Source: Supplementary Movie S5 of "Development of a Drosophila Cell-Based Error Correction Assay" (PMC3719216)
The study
The authors work with cultured Drosophila S2 cells in which the fly kinesin-5 motor, Klp61F, is depleted by RNAi and human kinesin-5 (Eg5) tagged with mCherry is expressed from a copper-inducible promoter. Available small-molecule kinesin-5 inhibitors act on human Eg5 but are reported not to affect Klp61F. Eg5-mCherry levels vary from cell to cell, and some cells have no detectable signal.

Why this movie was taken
To film living Klp61F-depleted cells during treatment with the Eg5 inhibitor S-trityl-L-cysteine (STLC, 10 µM), added between 00:00 and 02:00. A cell expressing Eg5-mCherry lies near a mitotic cell without it. Upper left: GFP-α-tubulin (microtubules, including the spindle). Upper right: Eg5-mCherry. Lower left: merge, tubulin green and Eg5 red. Lower right is empty. The printed clock (min:s) runs from 00:00 to 60:13 over 31 frames, on average about 2 min apart. Scale bar 10 µm.

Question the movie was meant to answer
What happens, if anything, to the spindle and to the distribution of Eg5-mCherry after STLC is added, and how do the two cells compare?

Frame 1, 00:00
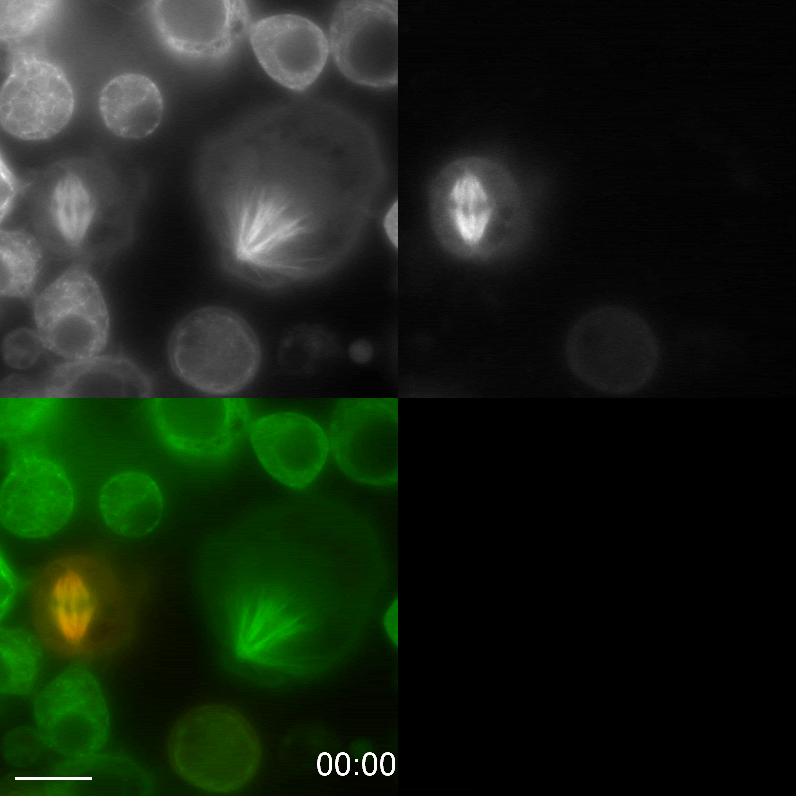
Kinesin-5 builds and holds a bipolar spindle: its four-headed motor crosslinks antiparallel microtubules and walks toward both plus ends, pushing the poles apart against inward forces, such as those from minus-end-directed kinesin-14. In these S2 cells the fly motor, Klp61F, has been depleted, so pole separation should depend on human Eg5-mCherry where it is expressed.

Before the drug, the two mitotic cells are already in different states. The Eg5-expressing cell has a compact, bipolar spindle with two focused poles. Eg5-mCherry is concentrated along its microtubule bundles, with a weaker band at the equator and a dim cytoplasmic pool. This looks like metaphase, although the chromosomes are unlabelled. The larger neighbour has no detectable Eg5 and carries a monopolar array, its bundles fanning from a single focus, as expected without kinesin-5. Nearby interphase cells have microtubule networks, and one has faint, diffuse Eg5.

STLC binds an allosteric pocket in the Eg5 motor domain and, in other work, blocks ADP release and weakens microtubule binding. The experiment therefore asks whether an already assembled spindle still needs Eg5 activity, and whether inhibited Eg5 stays on it. The neighbour, lacking the drug's target, serves as an internal comparison. The rescue is inferred from one cell, so its history and residual Klp61F remain unknown.

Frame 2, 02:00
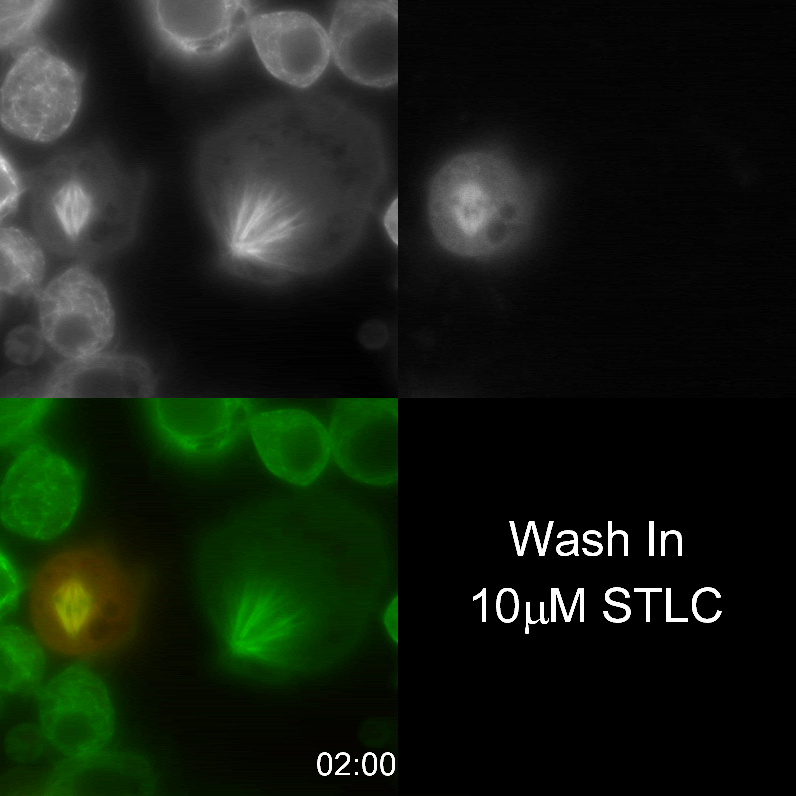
Within two minutes of STLC wash-in, Eg5 starts leaving the microtubules and the spindle begins to shorten. Eg5-mCherry over the bundles falls from about three to about two times the cytoplasmic level, while the cytoplasm brightens by roughly 30% and the whole-cell signal barely changes, so existing motor is redistributing. A clear remnant still outlines the spindle. GFP-tubulin marks robust bundles, so the motor has not simply lost its track. This fits drug-bound Eg5 being held in a weakly binding state [PMC9597087], and it shows that the drug enters the cell quickly.

The spindle is still bipolar, but pole-to-pole length has fallen from about 9 to just under 8 µm. With outward sliding reduced, inward forces probably win: kinesin-14 (Ncd) sliding, perhaps aided by depolymerization at the poles. Some tilt could exaggerate the shortening.

The neighbour without Eg5 keeps its monopolar array essentially unchanged, arguing against gross microtubule damage by the wash or drug, although an array that is already monopolar cannot report on pole collapse. The faintly Eg5-positive interphase cell is gone, probably dislodged by the wash.

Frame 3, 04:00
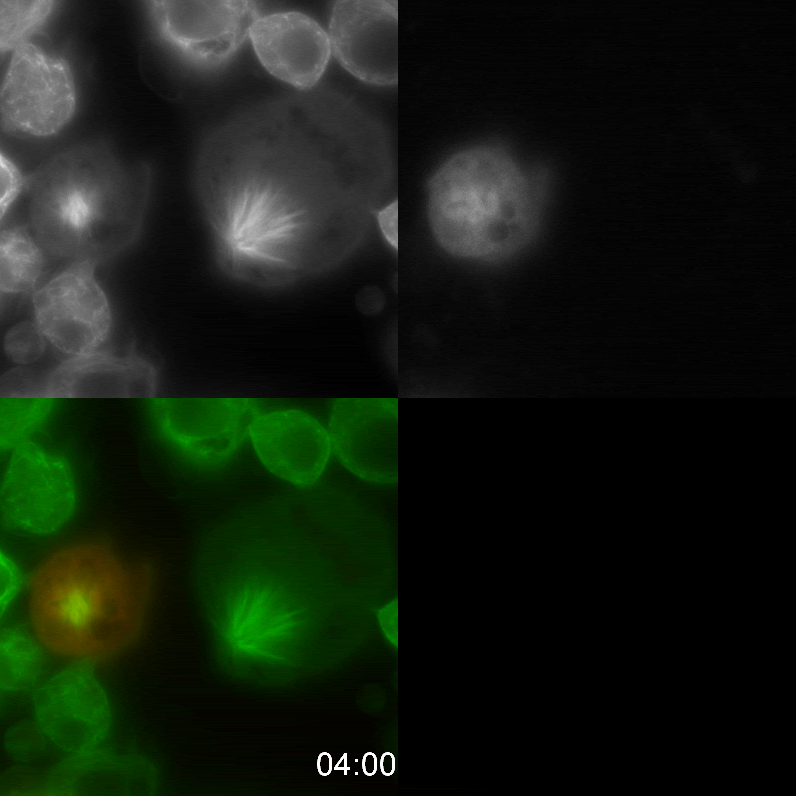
The bipolar spindle is now collapsing. By four minutes on the clock, the two focused poles can no longer be told apart: GFP-tubulin has drawn into one short, bright mass, about 60% of the spindle's starting length, with faint fibres splaying outward. An assembled spindle in this cell therefore seems to need continuing Eg5 activity. Without outward sliding, minus-end-directed Ncd can probably pull the poles together along antiparallel overlaps, while K-fibres remain or regrow around the merging centre. The persistent bundles argue against wholesale depolymerization, although a spindle tipped toward the viewer could also look this compact, so later frames must show whether a true monopole forms.

Eg5-mCherry has lost its crisp spindle outline and is now a hazy central enrichment, about 1.7 times the cytoplasm. Elongated dark gaps flank the spindle inside this haze, near the former equator, and are possibly chromosomes excluding soluble motor. The larger round patches beside the spindle, dark in tubulin too and already present at 02:00, are more likely vacuoles or other organelles. The Eg5-negative neighbour keeps its one-focus fan, so its microtubules are not generally disrupted.

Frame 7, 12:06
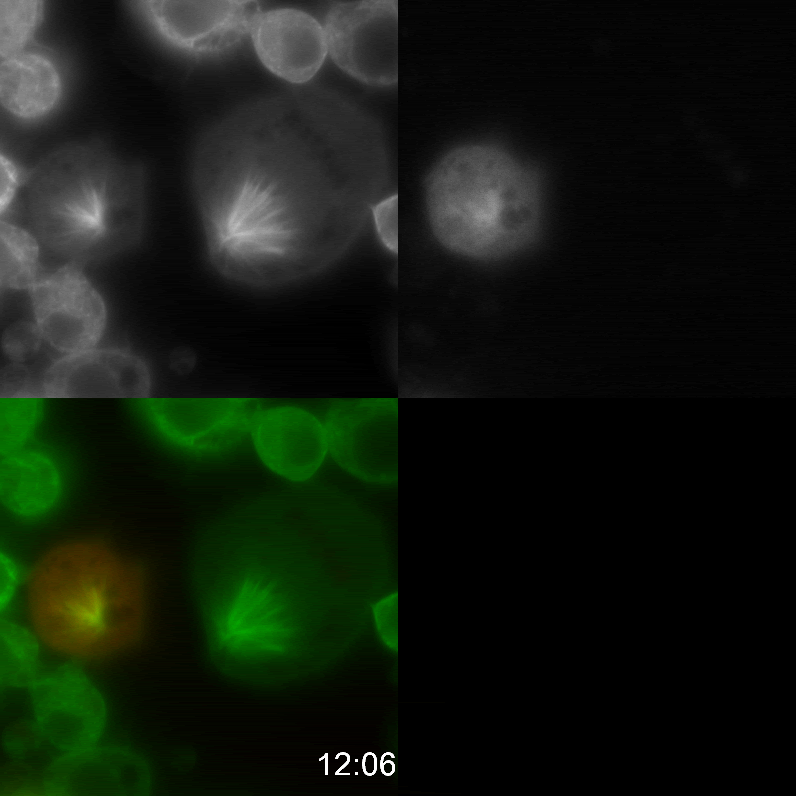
The collapse has ended in a true monopole, which settles the earlier doubt about a tipped spindle. By 06:01 the compact mass has a single focus with bundles radiating from it. By 10:06–12:06 it opens into a one-sided fan, its focus shifted off centre. Pole merging was therefore fast, within about four minutes of the first visible Eg5 loss, while the rearrangement from star to fan was slower. Stable K-fibres tied to chromosomes on one side probably set the asymmetry, with chromosome-directed ejection forces or cortical pulling moving the fused poles the other way; neither is visible here.

Eg5-mCherry remains mostly cytoplasmic, with only a hazy enrichment over the fan, steady at about 1.7 times the cytoplasm and perhaps weakly bound motor. The round vacuole-like patches now lie beyond the focus, opposite the bundles, where chromosomes would not be expected.

The Eg5-negative neighbour keeps its fan. The treated cell now resembles it, as expected if STLC reproduces kinesin-5 loss.

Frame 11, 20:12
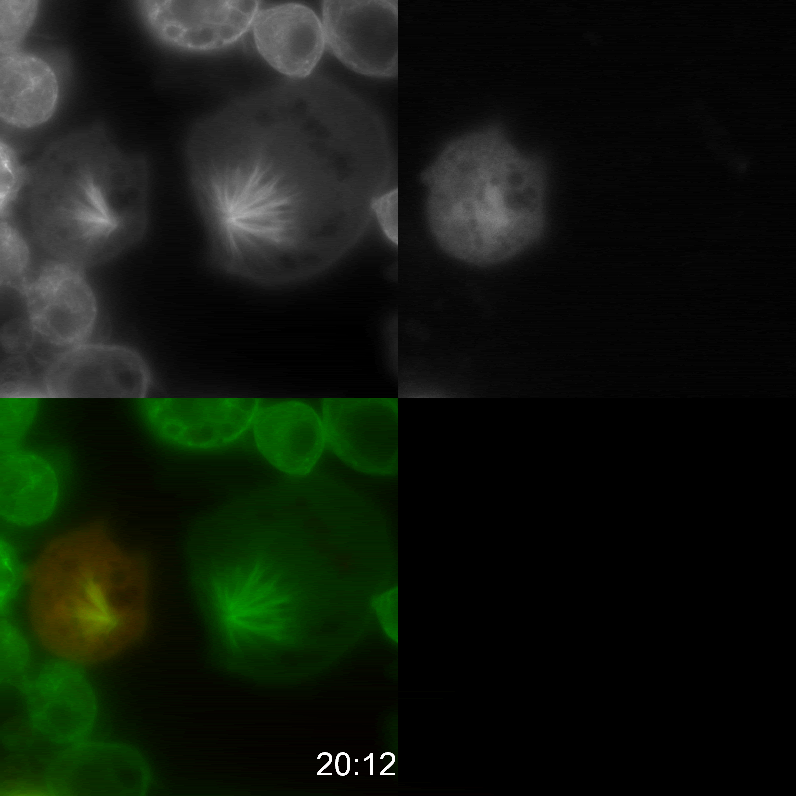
The drug-treated cell has settled into a stable monopole and shows no recovery of bipolarity. Its K-fibre-like bundles stay gathered on one side of a single focus, which creeps a little closer to the cell edge beside the vacuoles. Inward and outward forces have probably reached a new balance, with little antiparallel overlap left to slide. Neither cell shows anaphase or mitotic exit. In other work, monopolar attachments without proper tension keep the spindle checkpoint active, but neither chromosomes nor checkpoint proteins are labelled here.

Eg5-mCherry is at its most dispersed, with a haze over the fan of about 1.6 times the cytoplasm. By 16:06–20:12 small dark notches border this haze around the outer ends of the bundles, where chromosomes excluding the motor would be expected in a monopole. The modest overall dimming could be photobleaching.

The Eg5-negative neighbour's monopole does change. Between 12:06 and 16:06 its focus moves away from the nearby cortex, and its narrow fan opens to roughly a half-circle, with bundles now also reaching toward that cortex. It lacks detectable drug target, so this is probably ordinary monopole remodelling or rotation rather than an STLC response. Thus fan shape alone cannot report drug action; Eg5 loss and pole collapse can.

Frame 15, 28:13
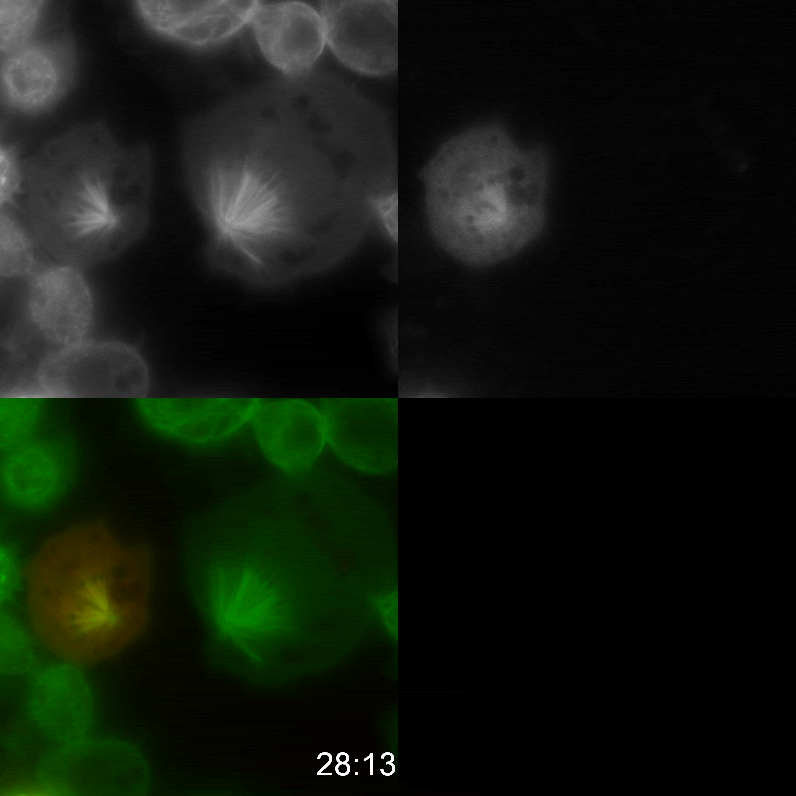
The STLC-treated cell stays monopolar, but its single focus keeps rearranging the bundles attached to it. At 20:12 two main clusters dominated; from 22:12 a separate lower bundle splays out, and by 28:13 the fan is a more even spread of short, discrete bundles. The focus stays beside the vacuoles. The pole is therefore stable while its microtubules turn over and pivot, probably as K-fibres lengthen, shorten and follow chromosomes we cannot see. No second pole splits off, consistent with continued Eg5 inhibition.

Eg5-mCherry remains mainly cytoplasmic, but it begins to gather over the fan again: its level there rises from about 1.6 to 1.8 times the cytoplasm and hints at individual bundles. The tubulin contrast of the same fan stays flat, so more microtubules in focus do not readily explain the rise, and a weakly bound fraction may be growing.

The Eg5-negative neighbour remodels too: its main fan narrows as one straight bundle separates on the lower side and lengthens after 24:12, perhaps a lone K-fibre or a non-kinetochore bundle. Both cells thus have dynamic monopoles without visible anaphase.

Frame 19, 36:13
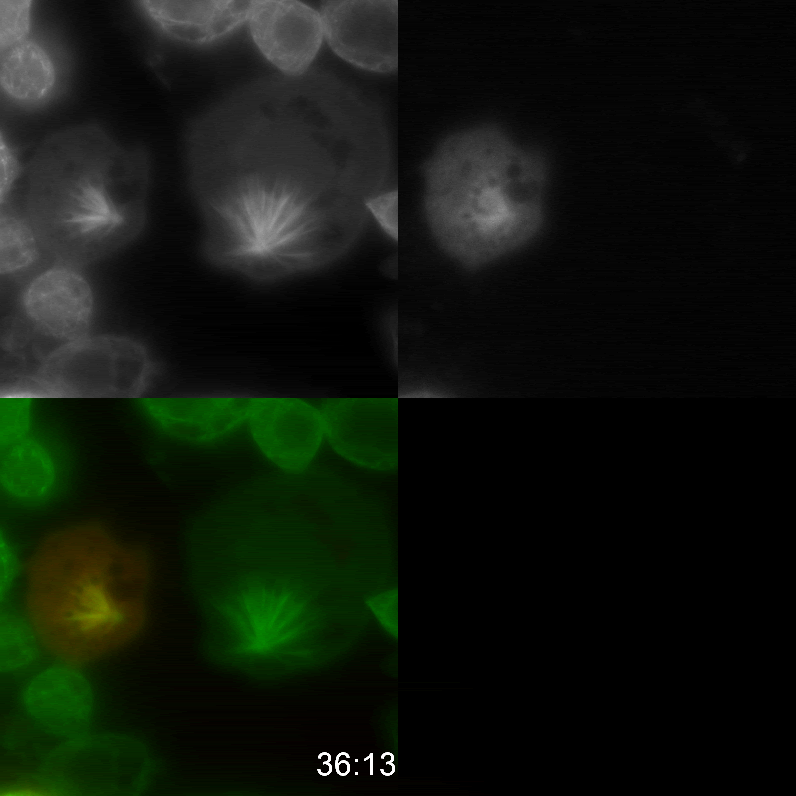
The Eg5-negative cell's monopole migrates as a unit while remaining single-focused. Over these eight minutes its focus first moves toward the lower cortex, then along it by 36:13, and its fan reopens into a nearly symmetric half-circle facing the cell interior. The lone bundle seen earlier persists to 30:13, then is no longer distinct as the focus shifts to the side it pointed toward. Cortical dynein pulling on astral microtubules, or uneven pushing from chromosome-bound bundles, could drive this, but neither chromosomes nor motors are visible. Since this cell lacks detectable Eg5, a moving pole does not require Eg5 sliding.

The STLC-treated monopole shifts much less: its focus edges slightly toward the cell edge beside the vacuoles, and its bundles regroup. Eg5-mCherry remains mainly cytoplasmic, with the fan-shaped haze persisting, which is compatible with a small weakly bound fraction. More than half an hour into treatment, bipolarity has not returned, and neither cell shows anaphase.

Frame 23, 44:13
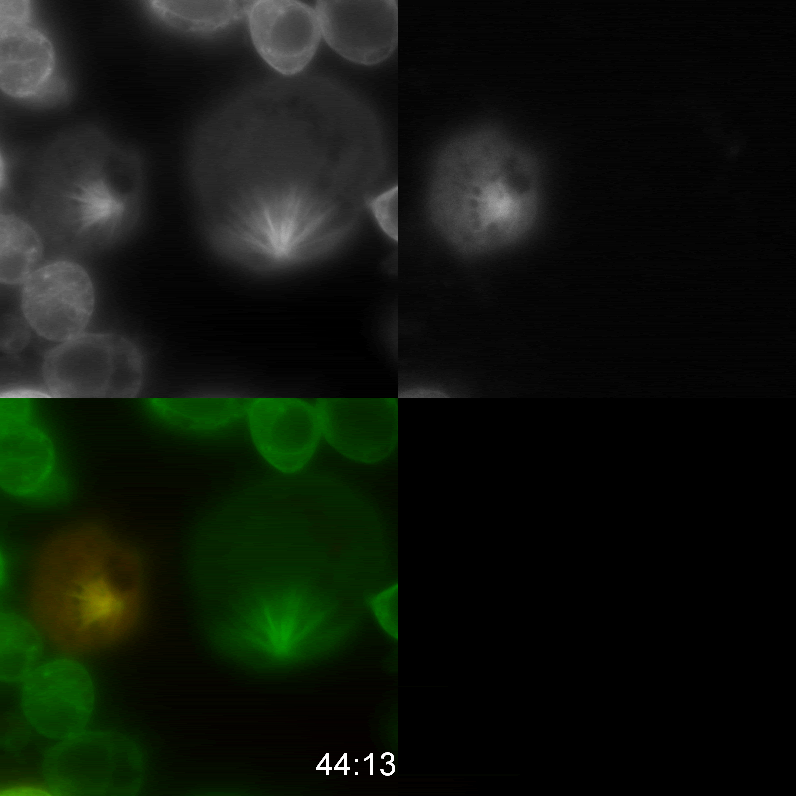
Both cells remain monopolar and show no anaphase, but Eg5-mCherry keeps building up on the treated cell's microtubules. Its level over the fan climbs from about 1.9 to 2.1 times the cytoplasm by 44:13, continuing a slow rise since 20:12, and the signal tightens into a compact patch matching the tubulin fan. The patch itself brightens while the cell as a whole dims, so motor is concentrating there. A weakly bound fraction, or motor held by spindle-associated partners, would explain this; what binds does not restore pole separation. The focal plane also shifts, as neighbouring interphase cells look different, but the tubulin contrast of the same fan changes only slightly, so focus alone is a poor explanation.

The small dark notches seen earlier still line the outer ends of the bundles and are now sharper against the brighter patch. They are distinct from the larger vacuole-like patches beside the focus, and probably mark chromosomes excluding the motor.

In the Eg5-negative neighbour, the focus continues slowly along the lower cortex, and its bundles separate into fewer distinct spokes facing the interior. This looks like continued Eg5-independent remodelling, although focus may affect the spoke count.

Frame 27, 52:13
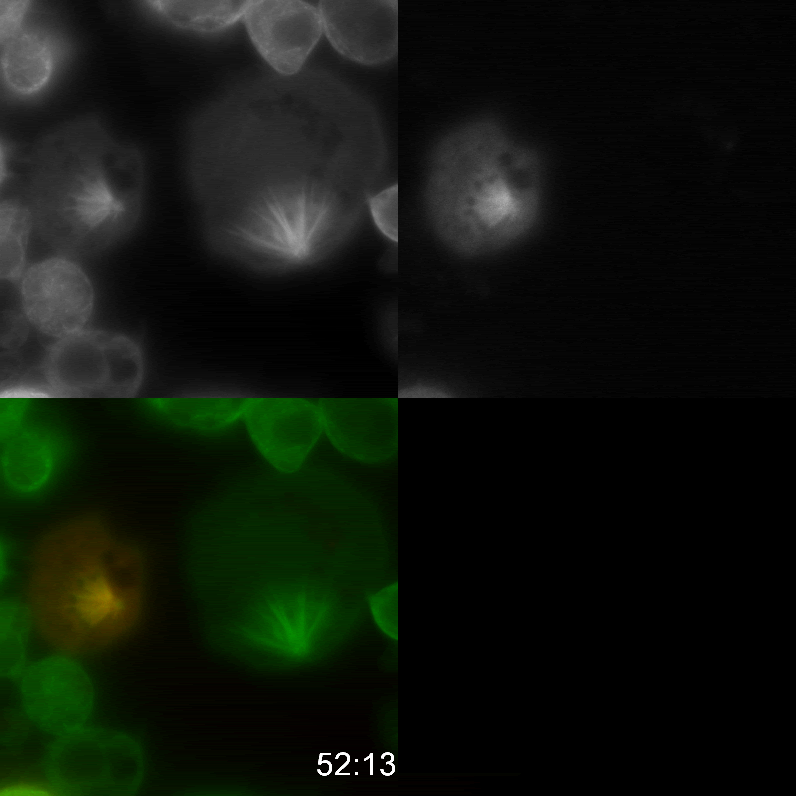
Both cells remain in a monopolar mitotic state, and fifty minutes of STLC has not let the treated cell rebuild a second pole. Its focus edges slightly further toward the cell edge beside the vacuoles, while a lower bundle splays out around 48:13 and is drawn back into a compact fan by 52:13. K-fibre turnover and pivoting probably continue without the outward sliding needed to split the pole.

Eg5-mCherry over this fan edges up to nearly 2.3 times the cytoplasm. It holds through another focus change near 48:13, when the tubulin contrast of the same fan dips, so focus is an unlikely cause. Soluble Eg5 filling an organelle-poor spindle region could look similar at one moment, but would not readily explain the slow growth, which favours weakly bound motor. The dark notches also persist at the bundles' outer ends, which supports their being chromosomes.

The Eg5-negative neighbour's focus slides a further 2 µm or so along the lower cortex, and its fan becomes lopsided, with its longest bundles trailing behind. Uneven cortical pulling or chromosome-linked pushing could drive this, without detectable Eg5.

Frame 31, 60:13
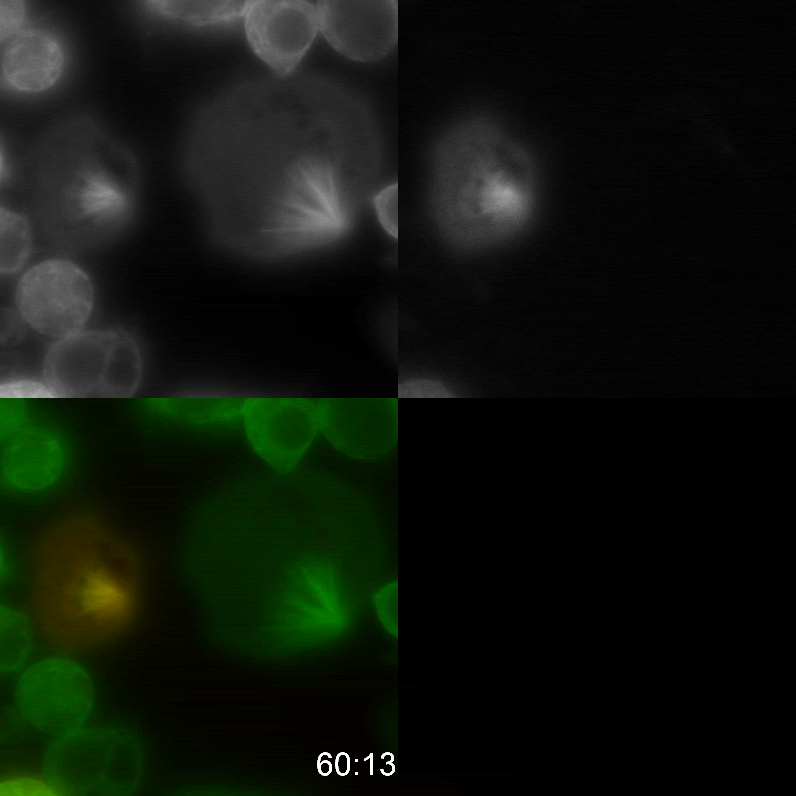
After nearly an hour in STLC, the treated cell remains monopolar with no sign of anaphase: losing Eg5 activity apparently undid its bipolarity within minutes, with no recovery during the movie. Its bundles shift slightly around an almost stationary focus near the cell edge. Eg5-mCherry over this fan levels off at about 2.2–2.3 times the dim cytoplasmic pool, below the threefold level before the drug, so partial retention or rebinding is plausible but does not separate the poles. The notches blur by 60:13, probably with focus.

The Eg5-negative neighbour's pole speeds up: it travels 6–7 µm in eight minutes, about a quarter of the cell's diameter, along the cortex, its bundles swinging with it to keep facing the interior. This directed movement suggests cortical pulling, probably by dynein, though chromosome-linked pushing remains possible.

Already monopolar, this neighbour argues against gross microtubule damage but cannot show that the collapse was Eg5-specific. Better evidence comes from the paper's companion movies at 1 µM STLC: cells not depleted of Klp61F stay bipolar for over 45 minutes, one of them even as Eg5 leaves its spindle, whereas another depleted Eg5 cell collapses.

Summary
Kinesin-5 crosslinks antiparallel microtubules and slides them apart, opposing inward forces that probably come from minus-end-directed Ncd. At 00:00, the Klp61F-depleted cell expressing Eg5-mCherry has a bipolar spindle about 9 µm long, with Eg5 on its bundles at about three times the cytoplasmic level. The larger cell without detectable Eg5 is monopolar.

By 02:00, after STLC addition, that ratio has dropped to about two, the cytoplasm has brightened and the spindle has shortened to just under 8 µm. By 04:00 the poles can no longer be told apart, and by 06:01 the bundles radiate from one focus. Robust bundles remain, so this is pole merging rather than wholesale microtubule loss. By 12:06 the star has become a one-sided fan, which keeps rearranging until 60:13 without recovering bipolarity or showing anaphase. Eg5 over the fan is lowest at about 14:06–20:12 (1.6 times the cytoplasm), then slowly climbs to about 2.3.

The neighbour stays monopolar throughout, but its pole is mobile, especially after 28:13.

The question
The movie answers clearly what happened in these two cells, and only partly why. In the Eg5-expressing cell, Eg5-mCherry leaves the spindle in large part (from 00:00–02:00, continuing to 04:00) and the bipolar spindle collapses into a monopole (02:00 to 06:01) that lasts to 60:13. Release is incomplete and partly reverses. The neighbour is monopolar before and after STLC; it remodels and moves, and the two cells end up alike.

The timing fits Eg5 inhibition. But there is one cell of each kind and no vehicle control, and a cell that starts monopolar cannot collapse, so this movie alone does not show target specificity. The paper's companion movies at 1 µM STLC support it: cells not depleted of Klp61F stay bipolar, while another depleted Eg5 cell collapses and, after wash-out, regains a bipolar spindle. No Klp61F control is shown at 10 µM.

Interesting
1. Eg5-mCherry gathers again on the treated monopole from about 24:12, although no wash-out is marked. The fan brightens while the whole cell dims and tubulin contrast stays nearly flat, so I am fairly sure of the enrichment and less sure of its cause: weak or partner-mediated binding, or a falling drug level. In the companion wash-out cell, the ratio returns to about three before bipolarity does. FRAP, with soluble mCherry as a control, and fresh STLC added at 40 minutes would separate these.

2. The Eg5-negative monopole moves about 14 µm net between 28:13 and 60:13, largely along the cortex, fast at first (28:13–36:13) and at the end (52:13–60:13, about 0.8 µm/min) and slower between. The movement is clear; the cause is not. Cortical dynein pulling or chromosome-linked pushing could drive it. Dynein or Mud depletion, or laser-cutting astral microtubules, would help separate these.

3. The Eg5-negative cell is about 1.6 times as wide as the treated cell (roughly 26 versus 16 µm). It may be polyploid after earlier failed divisions without kinesin-5. This is speculative, since S2 cells vary in size and flatten differently. DNA content and centrosome counts across Eg5 levels, plus long-term lineage imaging, would test it.

